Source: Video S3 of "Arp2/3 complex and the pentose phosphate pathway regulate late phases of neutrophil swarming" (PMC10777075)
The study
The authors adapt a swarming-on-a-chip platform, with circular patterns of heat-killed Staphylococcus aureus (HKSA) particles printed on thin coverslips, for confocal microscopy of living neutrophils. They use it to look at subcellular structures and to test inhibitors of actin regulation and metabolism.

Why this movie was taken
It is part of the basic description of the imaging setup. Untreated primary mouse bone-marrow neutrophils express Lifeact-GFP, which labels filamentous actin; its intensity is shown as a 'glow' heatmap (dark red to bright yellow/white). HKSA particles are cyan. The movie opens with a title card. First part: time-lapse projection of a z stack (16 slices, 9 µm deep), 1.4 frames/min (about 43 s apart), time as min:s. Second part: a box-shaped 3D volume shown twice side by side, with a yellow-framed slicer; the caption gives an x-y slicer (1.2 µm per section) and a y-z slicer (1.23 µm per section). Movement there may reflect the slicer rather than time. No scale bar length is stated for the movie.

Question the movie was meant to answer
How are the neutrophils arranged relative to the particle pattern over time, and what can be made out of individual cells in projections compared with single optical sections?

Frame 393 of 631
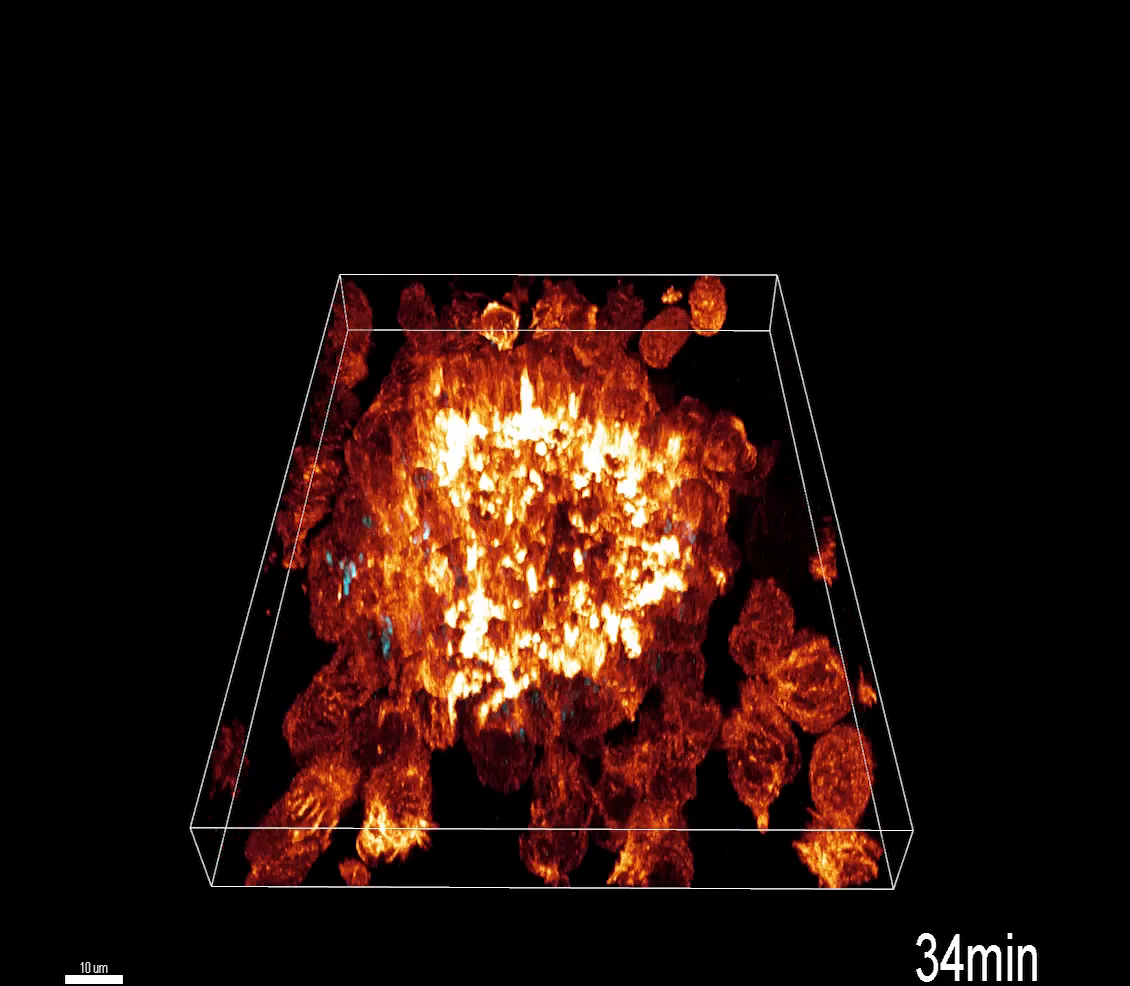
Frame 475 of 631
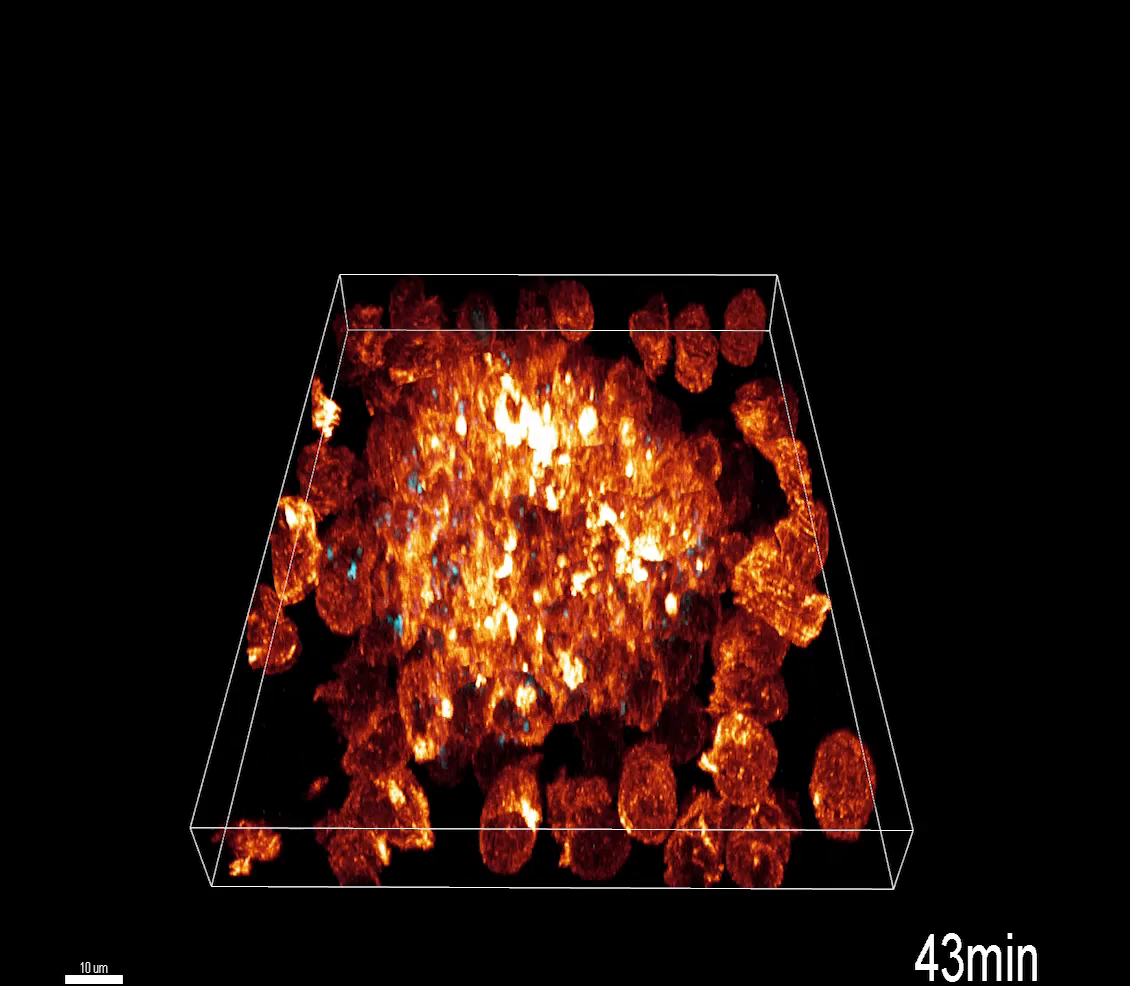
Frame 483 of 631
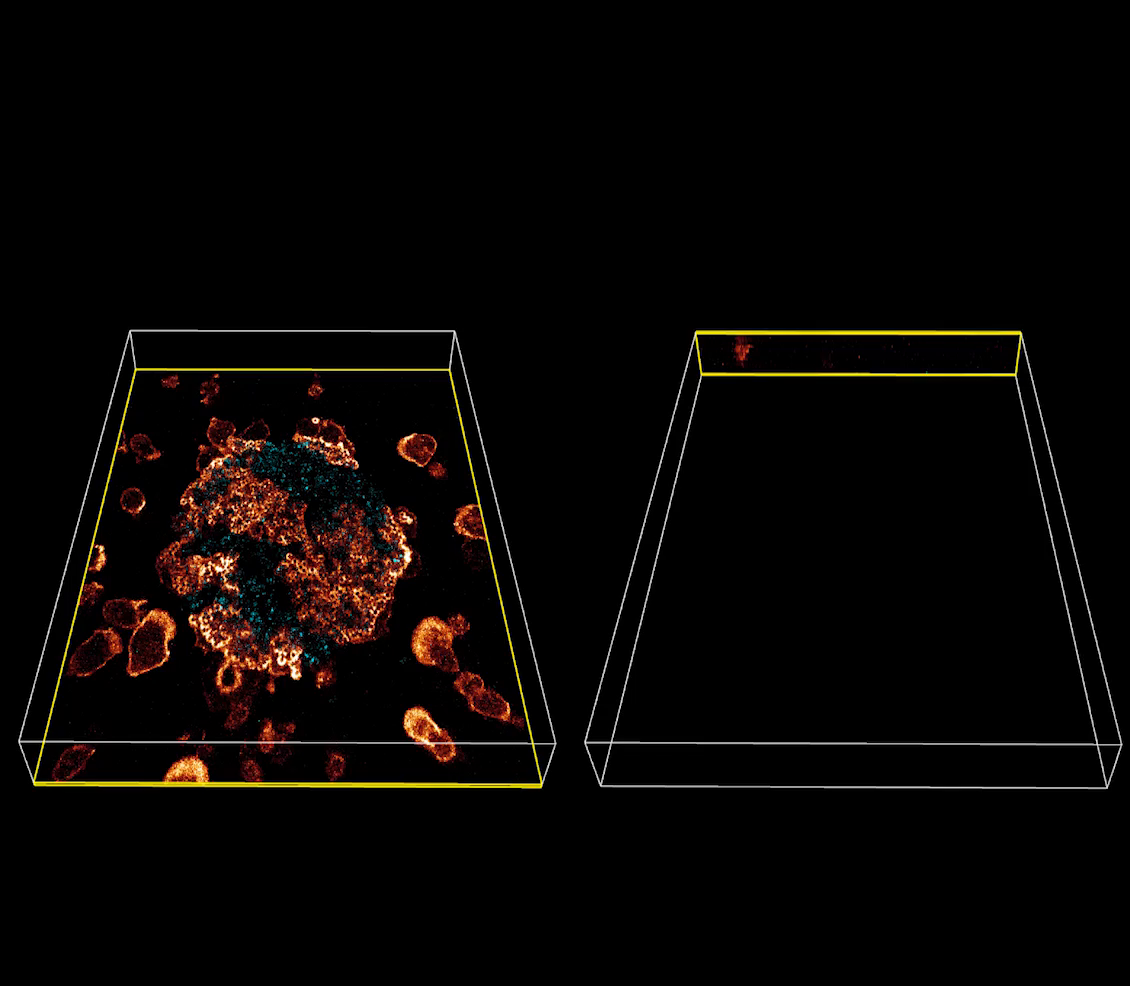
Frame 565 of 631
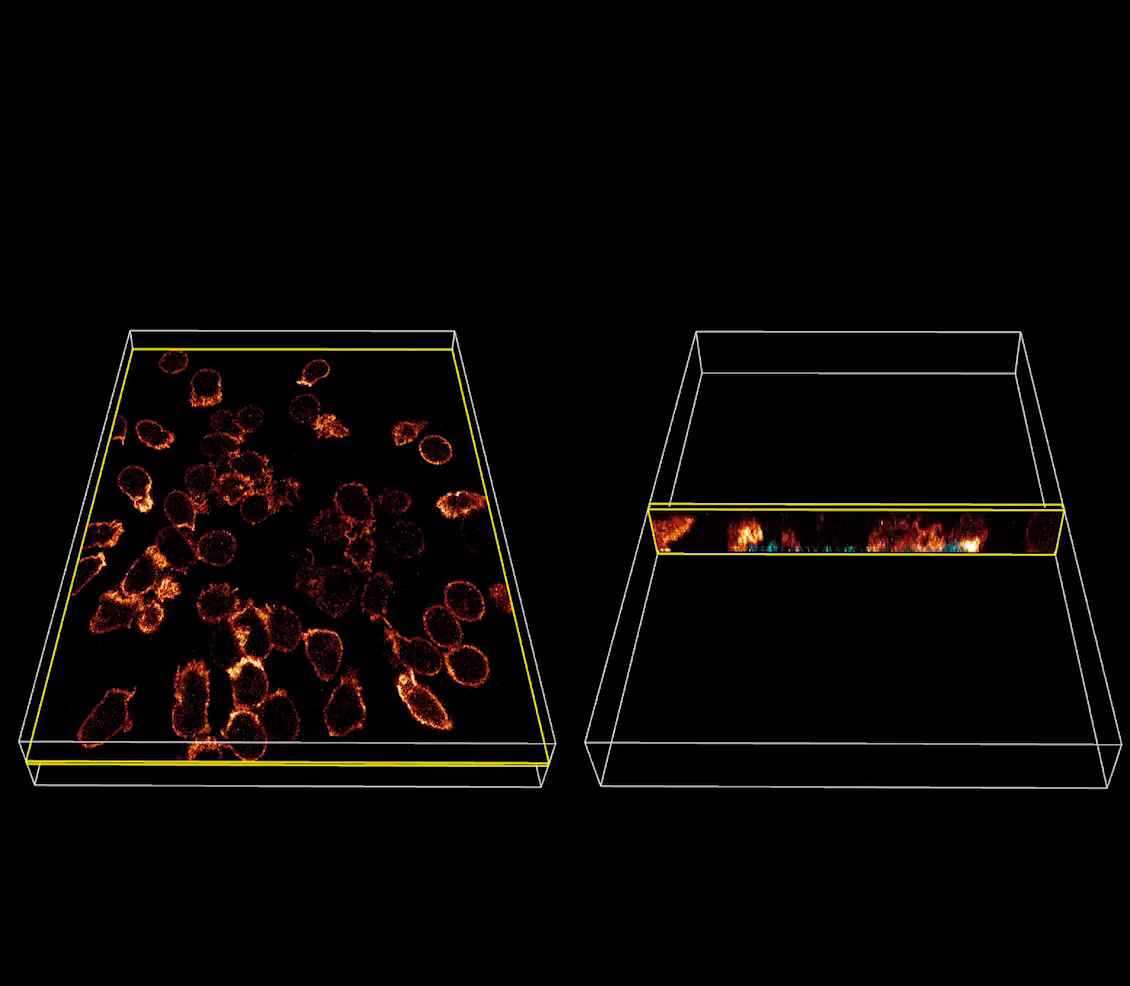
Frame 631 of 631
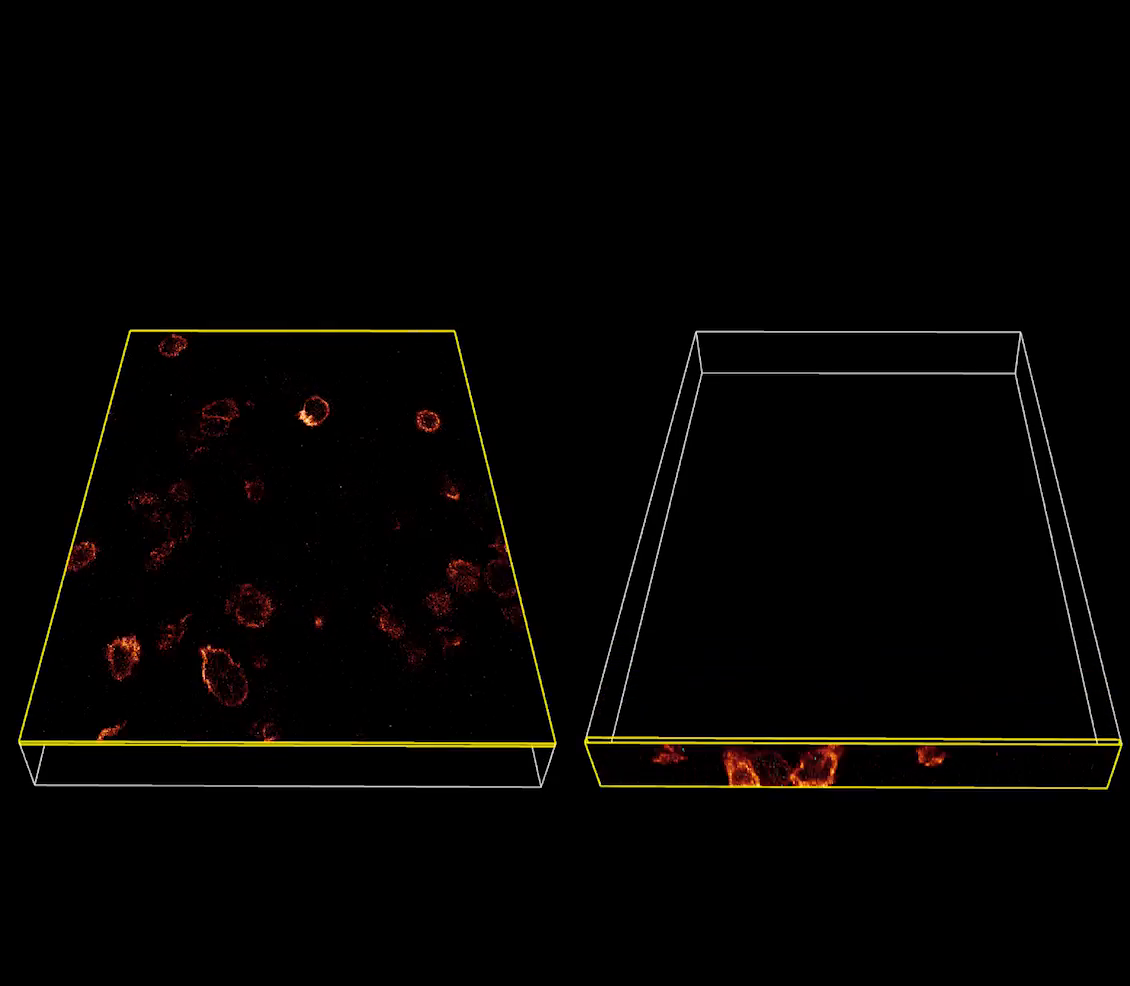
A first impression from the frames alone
Carpet of small basal F-actin rings, most without visible particle signal inside. Seen: F-actin over the disc resolves into closely packed rings in the lowest slices, sparse a little higher and absent under most off-disc cells. Most ring centres lack clear particle signal, while uncovered gaps still show particles. Established: phagocytic cups and podosome-type adhesions can both form F-actin rings. Inference: each neutrophil may be attempting many cups on surface-bound particles at once (frustrated uptake), or bacterial contact may induce a podosome-like array. Dense arrays of this kind at a swarm core deserve a direct identity test.

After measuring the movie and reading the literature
Actin rings under swarming neutrophils: probably phagocytic cups
Where mouse neutrophils sit on a printed patch of dead bacteria, their undersides show many tiny actin rings, which the source paper already shows and describes as cup-like attempts to swallow the particles.

When neutrophils settle on surface-bound bacterial particles, the underside of each cell can meet many targets at once. Video S3's slicer cuts through that contact zone. Frames 483-523 are four distinct sections of one swarm. In the lowest, the cell-covered disc carries a fine actin mesh in which small rings are plain to see, especially at sheet margins.

Two tests went against a strong reading. First, ring shape is not established by counting: phase-randomised texture gives as many detections (64.7 against 47 in a central patch), and a stricter template finds nothing above null in six patches. Second, no particle signal registers with the rings of this movie (399 detections; 263 at higher contrast). What is measured is location: ring-like texture is about three times denser on the disc than under off-disc cells in the lowest section (14.4 against 5.1 per 1000 pixels), reaches the off-disc level by frame 533, and rises slightly again higher up.

The lack of particles inside is true of the picture, not shown for the sample. The frame is a blended heatmap; particles painted in afterwards are detectable, but that does not reproduce masking by the actin overlay. Video S6, with separable colours, gives partial support: particle signal at ring centres averages 26 against 8 in matched positions and is strong in 18% of 698 detections against 3%. Yet 82% lack strong signal, the median is only 3.1 against 1.5, and in one frame enrichment is absent. Some rings visibly hold particles.

The paper already contains the finding. It describes ring-like actin around particles as reminiscent of phagocytic cups, shows it in human cells (Fig 5B) and cups forming within about a minute in a mouse cell (Fig 5C), and uses cups at the bottom plane as its mark of contact (Fig 6A, B). Fig S4 shows the same carpet in live mouse neutrophils, captioned as cup-like interactions.

I therefore favour cups at about 80%. That is an inference from S6 and the figures to Video S3. A podosome-like array is less likely: macrophage phagocytic podosomes are actin cores around IgG disks (PMC9329332), whereas here actin surrounds a hole. No adhesion marker exists, so it is not excluded. Frustrated uptake of these rings is untested; particle loss and acidification in Fig 5A, D show that uptake often succeeds. What is left is a minor question: whether some rings are truly empty. The raw particle channel and tracking of single rings would settle it. Interest is low.

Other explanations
1. Podosome-like array induced by bacterial contact, no particles inside: about 7%. For: no particle registration in Video S3. Against: registration in S6 and Fig 5B/C; podosomes have an actin core, not a hole (a check for macrophages). No adhesion marker, so untested.
2. Mostly emptied cups or phagosomes whose particle has gone: about 8%. For: 82% of S6 detections lack strong signal. Untested by tracking.
3. Apparent rings in a noisy actin mesh: about 5% as the whole account, and plausibly a large share of detector hits, since random texture scores as high. Against: clear single rings by eye and in Figs 5 and S4.
Frustrated uptake is a variant of the cup account, not a separate rival here: untested for these rings; Fig 5A (about 500 to about 50 particles in 2 h) and Fig 5D (acidified particle) show that uptake often succeeds.

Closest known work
PMC10777075 (source, opened): nearest. Same cells, same structures, read as phagocytic cups. Left over: only the count of registration, and the open question of rings without visible particles.
PMC9329332 (opened at passages): macrophages on IgG disks form regular arrays of phagocytic podosomes, actin cores in a circle about 1.8 um from disk centre; differs in cell type, flat ligand, cores rather than holes.
PMC9560619, PMC13142426 (not opened, abstracts only): podosome rosettes at IgG disks; actin architecture at cup stages in macrophages.

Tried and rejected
Ring counting as proof of ring shape: rejected, phase-randomised and inverted controls match or exceed it. Normalised ring template: uninformative, 0 of 6 patches above null. Time-0 particle positions of Video S3 mapped into the slice: rejected, gap particles matched only at r=0.10 after shifting, against 0.53-0.54 for projections near the slice time, so no positive control across time. Same idea in Video S6: within 8 px of an initial particle 42% vs 11% by chance in frame 187, but mostly 10-22% vs about 10% later, and 0% vs 10% in frame 242.

